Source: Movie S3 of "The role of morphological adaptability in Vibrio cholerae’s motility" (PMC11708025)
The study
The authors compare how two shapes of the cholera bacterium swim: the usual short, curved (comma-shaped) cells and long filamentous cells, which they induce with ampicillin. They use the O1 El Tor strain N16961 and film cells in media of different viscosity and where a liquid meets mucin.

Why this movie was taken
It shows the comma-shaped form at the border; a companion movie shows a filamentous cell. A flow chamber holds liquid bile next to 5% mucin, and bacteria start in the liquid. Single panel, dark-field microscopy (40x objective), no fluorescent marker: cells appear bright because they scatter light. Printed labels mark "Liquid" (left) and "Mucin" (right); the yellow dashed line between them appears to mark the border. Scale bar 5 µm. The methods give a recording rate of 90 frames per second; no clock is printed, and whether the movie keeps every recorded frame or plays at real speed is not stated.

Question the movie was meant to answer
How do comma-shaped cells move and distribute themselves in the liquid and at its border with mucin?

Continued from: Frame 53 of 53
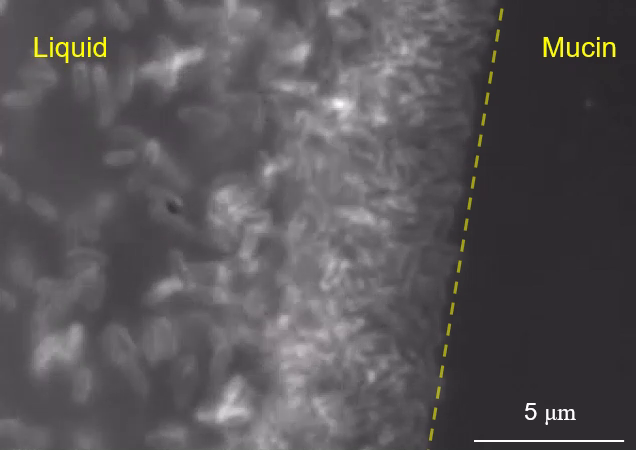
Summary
*V. cholerae* swims with one polar flagellum, and reversals and flicks redirect it. Here comma-shaped cells crowd on the bile side of 5% mucin and exchange places without visibly entering it. Times assume every 90-per-second frame was kept (total about 0.6 s). From frame 1 (0 s) the crowd is dense toward the border and sparser in the bile. Some cells keep their places while others appear, turn or vanish within frames. A probable swimmer crosses the loose zone by frame 13 (0.13 s). A resident of the crowd's inner edge, still for 25 frames, shifts, rotates and is gone by frame 29 (0.28–0.31 s). One bile cell appears to pivot about a pole (frames 9–35, 0.09–0.38 s) before fading from view. A clearer case is a rod in the bile that swings flat between frames 23 and 26 (0.24–0.28 s) and is upright again by frame 52 (0.57 s). Exchange is fastest about 4–6 µm from the border and slowest within about 3 µm of it. The border layer keeps its extent to frame 53 (0.58 s), but its fine detail differs clearly between the first and last frames, so it is not frozen.

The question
The movie answers partly. Distribution is clear: cells are dense on the liquid side and essentially absent from the mucin in every frame. A faint fixed speck stays visible in the gel, so a cell at least as bright should have shown. Movement is less clear. Frames 10–13 suggest fast swimming, and frames 23–29 and 41–53 show cells turning, leaving and replacing one another around steadier neighbours. Overlap, defocus and uncertain frame timing prevent reliable speeds, headings or reversal counts. The mucin probably hinders entry, but chemotaxis or chamber filling could also have built the crowd. In the companion movie a single filamentous cell turns back twice at the border and then swims into the mucin. One cell, without a crowd, is not a matched comparison, and so short a record here cannot exclude slow or rare entry by comma-shaped cells.

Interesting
1. A rod in the bile swings between two resting poses about 65° apart with one end held (frames 23–26 and 50–52). It is probably tethered at a pole, and motor switching could drive each swing, an early step in surface attachment; cells held by MSHA pili circle a fixed point in other work [PMC8282333]. Confidence is good for the tether, low for its cause. Film MSHA-pilus and flagellar-motor mutants with a labelled flagellum.

2. A resident that had not moved for 25 frames shifts, rotates and vanishes just after a bright body flashes nearby (frames 25–29). Swimmers may knock loosely held cells free, so crowding could feed its own turnover. Confidence is low, since replacement or tilting would look alike. Track sparsely labelled cells in three dimensions at different densities.

3. Cells within about 3 µm of the mucin exchange more slowly than those 4–6 µm back. Packing, gel contact or mucin dissolved into the bile could slow them, although dimmer, compressed image detail could exaggerate the difference. Short bodies there sometimes point roughly toward the gel (frame 32), but across the border layer as a whole no reliable alignment emerges. Confidence is moderate for the gradient, low for its cause. Compare live, non-motile and non-chemotactic cells beside mucin and an inert gel.

